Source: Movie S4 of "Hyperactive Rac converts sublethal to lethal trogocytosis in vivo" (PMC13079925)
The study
The authors express constitutively active Rac (RacG12V) in border cells, a small group of migratory somatic follicle cells, and use live imaging of egg chambers to study how these cells interact with the much larger germline nurse cells. An egg chamber contains 15 nurse cells and one oocyte, surrounded by follicle cells.

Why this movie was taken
It is the RacG12V condition (slboGal4; UAS-RacG12V), paired with a control movie (UAS-LacZ). slboGal4 drives expression in border cells. Green: border cell membranes (slbo4XPH-EGFP). Cyan: nurse cell membranes (UMAT-Lyn-TdTomato, germline-specific). Magenta: nuclei (histone-RFP from a ubiquitin promoter). Single panel; maximum z projections, one every 6 min, with a printed clock running from 0 to 126 min (22 frames). Scale bar 10 µm. Colours were separated by spectral unmixing, so brightness cannot be compared between movies.

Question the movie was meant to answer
When border cells express RacG12V, what happens over time to the border cells and to the nurse cell membranes and nuclei, and where and when do any changes occur?

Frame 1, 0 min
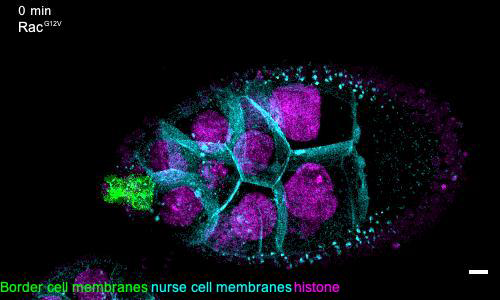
The egg chamber is a germline cyst wrapped in somatic follicle cells: 15 polyploid nurse cells, joined by ring canals, supply the oocyte at the posterior end. In normal stage 9 chambers, border cells leave the anterior epithelium and squeeze between nurse cells toward the oocyte, guided by receptor tyrosine kinase ligands. Local Rac activity drives actin-rich protrusions at the leading edge. RacG12V cannot efficiently hydrolyse GTP, so Rac signalling stays on without its normal spatial control; earlier work showed that this blocks migration. Because slboGal4 drives it in border cells and not in the germline, any damage to nurse cells would have to come indirectly, through contact, force or signals.

At this point the border cells are still a compact, two-lobed group at the anterior tip, touching the foremost nurse cells, with no long protrusion reaching between them. Lyn-TdTomato outlines largely continuous nurse cell borders, some edge-on and others spread as oblique sheets by the projection. Most nurse cell nuclei are large and rounded, and the posterior ones are biggest, as is usual. One anterior nucleus looks small and patchy; it may be abnormal already or only partly captured in the stack. The germline otherwise appears intact, giving a baseline for both membranes and nuclei.

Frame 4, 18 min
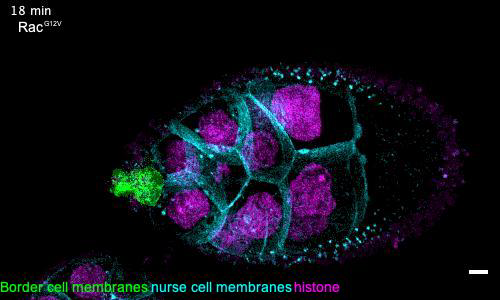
The border cells have not detached or begun to invade. Their posterior lobe becomes broader and rounder against the foremost nurse cells, while the narrower anterior lobe stays at the tip and no long protrusion enters the germline. This fits uniformly active Rac, which gives the group no front or rear. The cluster does sit several micrometres further posterior, but the anterior nurse cell nuclei and borders move gradually with it while the oocyte boundary holds still. The anterior germline is therefore being displaced or slightly compacted, which is not migration between cells. Border cell pushing or pulling could contribute, as could a slight tilt or relaxation of the chamber.

Lyn-TdTomato still outlines continuous nurse cell borders, and most nuclei keep their size. The small, patchy nucleus shrinks to a fragment by 6 min and stays that way. A drop this abrupt probably means it is leaving the imaged depth, though nuclear collapse cannot be excluded. Clear germline damage is not yet visible.

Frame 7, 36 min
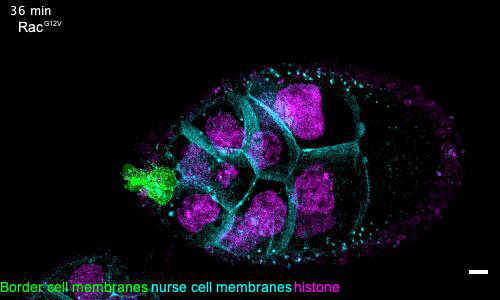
The whole egg chamber is now shrinking along its long axis. Between 18 and 36 min it loses about 9 µm of length, roughly 5%, with little change in width: the anterior tip moves in by about 7 µm and the posterior pole by about 2 µm. The border cells shift by the same 7 µm as the tip, so they are carried with it and do not advance between nurse cells. Foremost nurse cell nuclei and junctions move about 4-5 µm posteriorly and the oocyte boundary about 2 µm, so the nurse cell compartment takes most of the compression. A LacZ control chamber does not shorten over the same interval. Water loss from a stressed germline or contraction of the follicle sheath could cause this, although tilt would also shorten the outline. The cluster's posterior lobe becomes more wedge-shaped without extending a protrusion, consistent with uniform Rac activity.

The small central nucleus grows back into a larger, lobed profile by 36 min, so the earlier fragment was probably a change in sampled depth, not progressive collapse. Beside the border cells, Lyn-TdTomato increasingly overlaps the foremost nucleus, whose histone signal looks fainter. An oblique membrane sliding across it could explain this; early membrane disruption is possible, but no clear break is visible.

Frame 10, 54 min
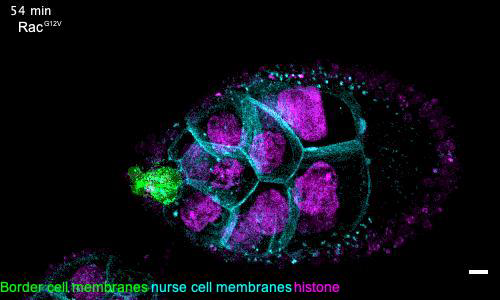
The egg chamber keeps shortening, by about 5 µm, but the front has almost stopped. The border cells and the anterior tip move in only about 2-3 µm, all of it by 48 min, and foremost nurse cell junctions about 2 µm. The posterior pole moves in about 3 µm while the oocyte boundary shifts less than 1 µm, so the oocyte end now takes much of the loss. Since the start the chamber has lost about 9% of its length. Shortening at the pole farthest from the cluster is hard to explain by border cells simply pushing or pulling at the tip, and fits volume loss or contraction of the whole chamber better. The border cells stay broad and blunt against the germline, consistent with Rac activity that lacks a front.

The small central nucleus enlarges mostly by 42 min, then holds as a rounded profile with clumped chromatin. That regained size supports a change in sampled depth; the clumping alone does not show cell death.

Lyn-TdTomato now outlines an anterior nurse cell edge beside the border cells, probably brought into view as the tip deforms. The foremost nucleus keeps its size beneath a stable membrane haze, favouring an oblique sheet over progressive disruption. No sharp border separates it from the clumped nucleus; that sheet may be their tilted boundary. Farther back, nurse cell borders remain continuous.

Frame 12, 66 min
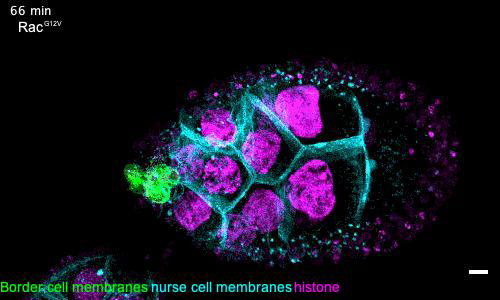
Nurse cell chromatin begins to brighten and compact across the cyst. From 54 to 66 min histone signal in the brightest nurse cell chromatin rises by about a third, and dark patches appear in one posterior nucleus and more strongly in the clumped central one. The neighbouring chamber's nucleus does not brighten, which argues against an imaging change, although sampled depth may contribute in single nuclei. Compact, bright histone spots also become more frequent in the follicle layer around the posterior pole, so somatic cells may be stressed at the same time.

The cluster and the foremost nurse cells slip about 2-3 µm back toward the anterior while the oocyte boundary stays nearly still. The chamber regains only about 1 µm of the 18 µm it lost, so the front relaxes slightly but the chamber stays short. The border cells still do not invade.

By 66 min the cluster's two lobes are more distinct, and a small ring-shaped membrane profile, first hinted at 60 min, faces the germline. It could be a rounded border cell, a bleb or a cup-like protrusion driven by Rac; uptake of nurse cell material is not shown. The Lyn-TdTomato outline of the anterior nurse cell edge disappears beside the cluster, through a depth change or local breakdown. The foremost and clumped nuclei now nearly touch with no clear membrane between them, though a tilted sheet would not be resolved here.

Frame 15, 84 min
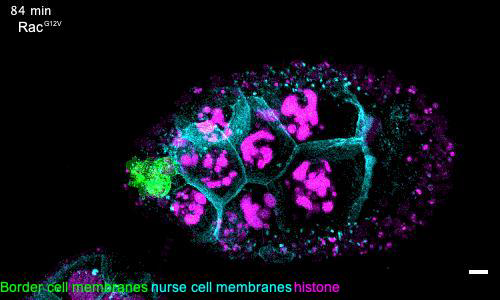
The nurse cells undergo cyst-wide nuclear collapse, the first clear sign that the germline is dying. By 72 min the anterior nuclei are pitted; by 78 min nearly every nucleus is breaking into dense clumps, including the posterior one that was still smooth, and by 84 min the chromatin forms crescents and separate balls. The earlier brightening and patchiness now look like the start of this.

The onset is staggered but not a simple anterior-to-posterior wave, since one large posterior nucleus was patchy early. Ring canals could spread ions, calcium or death signals through the cyst. Starved egg chambers also condense all their nurse cell nuclei together, in a death that needs the effector caspase Dcp-1 (PMC8228772), so this synchrony fits caspase-driven death and does not require acute ionic failure. The neighbouring chamber's nucleus stays smooth, arguing against a general culture problem. In the follicle layer, compact bright histone spots keep increasing.

Anterior Lyn-TdTomato borders stay strong, but the border on one side of the large posterior nurse cell fades to less than half between 66 and 78 min, so local partition loss may begin together with nuclear collapse. Germline membrane puncta also appear in the oocyte near its boundary. One outline encloses the foremost and central nuclei, though a tilted border between them could be hidden. The border cells' lobes merge into a broad mass that remains at the tip.

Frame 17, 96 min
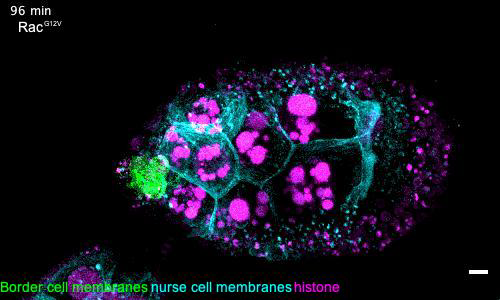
The nurse cell chromatin is now finishing its collapse: it rounds into dense, smooth bodies much as liquid drops relax. Posterior crescents give way to a few large balls, mostly by 90 min. One posterior nucleus then gathers much of its chromatin into a single sphere by 96 min, while its neighbour resolves into separate balls. Anterior nuclei keep many smaller clumps, often around an empty centre, perhaps because condensation began from more sites. Surface tension in hypercondensed chromatin could drive this; histone signal alone cannot show nuclear envelope rupture.

The anterior Lyn-TdTomato borders persist, but the posterior ones are weakening: the border between the two posterior nurse cells loses about a third of its signal, and the borders in front of them are reduced to thin lines. Partition decline therefore overlaps the end of nuclear collapse. The anterior nurse cells shift about 3-6 µm forward while the tip moves about 4 µm and the oocyte boundary barely moves. This could be relaxation of the earlier shortening or swelling of dying cells.

The round profile at the contact between border cells and nurse cells, present since about 66 min, now carries both membrane markers and a clear histone signal. Its persistence makes momentary overlap less likely and a pinched or engulfed nurse cell fragment more plausible; in another RacG12V chamber, border cells hold round bodies rimmed by nurse cell membrane. Stable overlap in the projection is not excluded.

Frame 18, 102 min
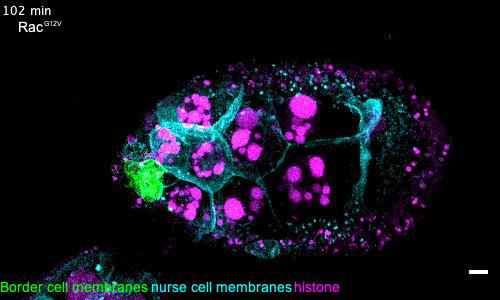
The dying anterior nurse cells now bulge forward beside the border cells, while the posterior nurse cells lose the wall between them. The foremost nurse cell edge advances about 5 µm toward the tip, junctions farther back about 2-3 µm, and the tip, border cells and oocyte boundary about 1-2 µm or less. This graded shift looks more like local swelling or release of compression than whole-chamber drift. Loss of ion control, with water entry, could swell the germline, although tilt may contribute.

Farther back, the border between the two posterior nurse cells drops to less than half its signal in 6 min and is now a thin line, whereas anterior borders stay strong. Partitions are therefore failing first far from the border cells.

The small triple-marked round profile, visible for about 30 min, is no longer distinct, and the border cells instead taper to a corner along the nurse cell edge. It may have been taken in, burst or moved out of depth. A compact histone-rich ball now lies at the cluster's margin, but whether it comes from that profile is unknown. Faint Lyn-TdTomato appears beside the cluster at the tip, perhaps displaced germline membrane.

Chromatin changes little in the posterior nuclei, while the central nucleus resolves into a ring of beads, so condensation is nearly finished. No membrane is resolved between the foremost and central nuclei in this projection.

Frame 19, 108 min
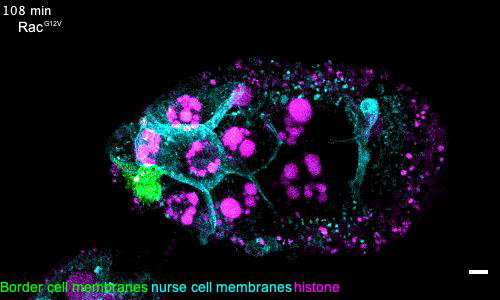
The dying anterior germline surges further toward the tip, past a border cell cluster whose main body hardly moves. The foremost nurse cell edge advances about 8 µm, the junction behind the central nucleus about 4 µm and the oocyte boundary only about 1 µm. The tip and posterior pole also shift about 2-3 µm forward, so a small whole-chamber drift adds to a real stretching of the front. Swelling or cytoplasmic flow after loss of ion control could drive this.

The border cells remain a compact mass but now extend a slender process toward the tip along the outer side of the foremost nurse cell; it does not enter between nurse cells. A compact histone-rich ball, with almost no Lyn-TdTomato, sits within the cluster. It could be a condensed somatic nucleus or ingested nurse cell chromatin.

The foremost nucleus pulls about 7 µm further from the central one. No border is resolved between them, but a tilted sheet could be hidden.

Farther back, the fading border between the two posterior nurse cells is now nearly gone, leaving a stub at the oocyte boundary, whose outer end looks like a rounded knob. This may be membrane breaking and recoiling far from the border cells; tilt alone would not readily explain its steady decline over the previous 24 min. Chromatin stays condensed, but one dim ball near the central group is replaced by a similar one closer to the periphery, possibly the same fragment displaced.

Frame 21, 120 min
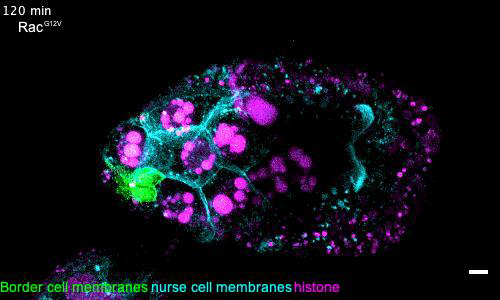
The posterior germline is now losing its partitions as well as its nuclei. The oocyte boundary becomes knobbed at both ends by 114 min, then shortens and curls into an S, as a membrane sheet would if it tore from its edges and recoiled. The curved border behind the middle nurse cells, thinning since about 78 min, largely vanishes. A large chromatin body appears about 20 µm in front of where the posterior sphere lay at 114 min, well beyond the chamber's 3-4 µm drift. It looks larger, dimmer and elongated. Cytoplasm rushing through a failed border could have carried the sphere, but a different nucleus entering view is as likely.

Anteriorly, the foremost nucleus resolves into a few balls and now lies in front of a Lyn-TdTomato sheet that at 108 min appeared on its tip side. The sheet separates it from the central nucleus, so a tilted border had probably been hidden, although a nucleus slipping past a broken edge would look similar.

Border cells stay at the tip, keep their slender process around the outer side of the foremost nurse cell and spread a short lobe along the nurse cell edge. The histone-rich ball stays in the cluster. The most severe membrane loss lies far from them, so direct contact alone cannot explain it; cyst-wide death or accumulated stress probably contributes.

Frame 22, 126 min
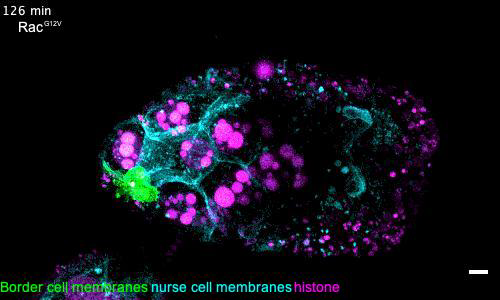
The posterior germline keeps coming apart, while the anterior nurse cells stay partitioned though their nuclei are dead. The oocyte boundary, an S joined by a thin strand at 120 min, is now two curled pieces with only a faint trace between them. This fits tearing near the middle and recoil, with membrane tension curling the free ends. The border running from the central nurse cells to the chamber's side now seems to end freely, so partition failure may be moving forward.

The large chromatin body that appeared at 120 min is gone, and a much smaller sphere sits about 20 µm away at the periphery. The size mismatch makes it unlikely that one sphere is being carried along; different bodies may be entering the imaged depth. Dim chromatin balls nearby shift about 5 µm forward, perhaps with mixing cytoplasm.

The border cells withdraw their short lobe, exposing the nurse cell edge, but keep the slender process around the outer side of the foremost nurse cell and the histone-rich ball inside the cluster. They end the movie still uninvasive at the tip. Germline collapse beyond the RacG12V-expressing cells is clear, but how they might trigger it is not shown.

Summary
An egg chamber is a germline cyst of 15 nurse cells and one oocyte, linked by ring canals and wrapped in follicle cells. Constant Rac activity should deprive border cells of the front-rear polarity needed to migrate, and here they stayed at the anterior tip for all 126 min. From 0 to 54 min the whole chamber shortened by about 9%, from both ends, and it stayed short; the border cells rode in with the tip. Nurse cell chromatin brightened from about 60 min, broke into dense clumps in nearly all visible nurse cells between 72 and 84 min, and rounded into smooth balls by 96-102 min. Some posterior borders began to fade at 72-78 min, during this collapse. Anterior nurse cells bulged forward beside the border cells from about 96 to 108 min. The border between the two posterior nurse cells thinned from about 78 min and was nearly gone by 108 min; the oocyte boundary curled and separated by 126 min. Swelling could explain the bulging, and tearing with recoil the curled membranes, but both are inferences.

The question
The movie answers what happened and when, but only partly where it began and not why. RacG12V border cells remain uninvasive, with a short lobe and, from 108 min, a slender process along the outer side of the foremost nurse cell. The order is chamber shortening, chromatin compaction, then progressive partition loss that overlaps the later collapse and is worst posteriorly, far from the border cells. Anterior borders stay largely intact, though oblique sheets obscure those beside the cluster. In the paired LacZ movie the border cells migrate, the chamber lengthens slightly, and nurse cell nuclei and borders stay intact for the same time. The contrast supports an effect of RacG12V, but one chamber of each kind cannot prove it or reveal the signal. Synchronous condensation resembles starvation-induced germline death, which needs the caspase Dcp-1 (PMC8228772); this movie carries no caspase reporter.

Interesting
1. The chamber shrinks for about an hour before chromatin compacts. Volume loss or sheath contraction may be an early step in killing, not a result of nuclear death. I am confident of the shortening, less so of volume loss over tilt. Test with full z-stack volumes and osmotic or myosin perturbation.

2. Compact bright histone spots multiply in the follicle layer from about 54-60 min, before most nurse cell nuclei fragment, and are rare in the control. Somatic cells may be dying too, so ring canals alone would not explain the spread. Confidence is moderate, since focus may contribute. Test with caspase, calcium and dye-entry reporters, comparing onset in both tissues.

3. Partitions fail mainly in the posterior. In a companion RacG12V chamber, posterior nuclei also lose their permeability barrier before anterior ones. Large posterior cells may be most fragile, or the lethal signal may emerge there. Test with nuclear-barrier and membrane reporters imaged together in full z-stacks.

4. A round profile marked by nurse cell membrane, border cell membrane and later histone persists at the border cell contact from about 66 to 96 min. A histone-rich ball with little nurse cell membrane signal lies in the cluster from 108 to 126 min. The first may be a nurse cell fragment being engulfed; the second may be ingested chromatin or a condensed somatic nucleus. Confidence is low to moderate. Test with single optical sections, germline-specific histone and knockdown of the engulfment receptor Draper in border cells.

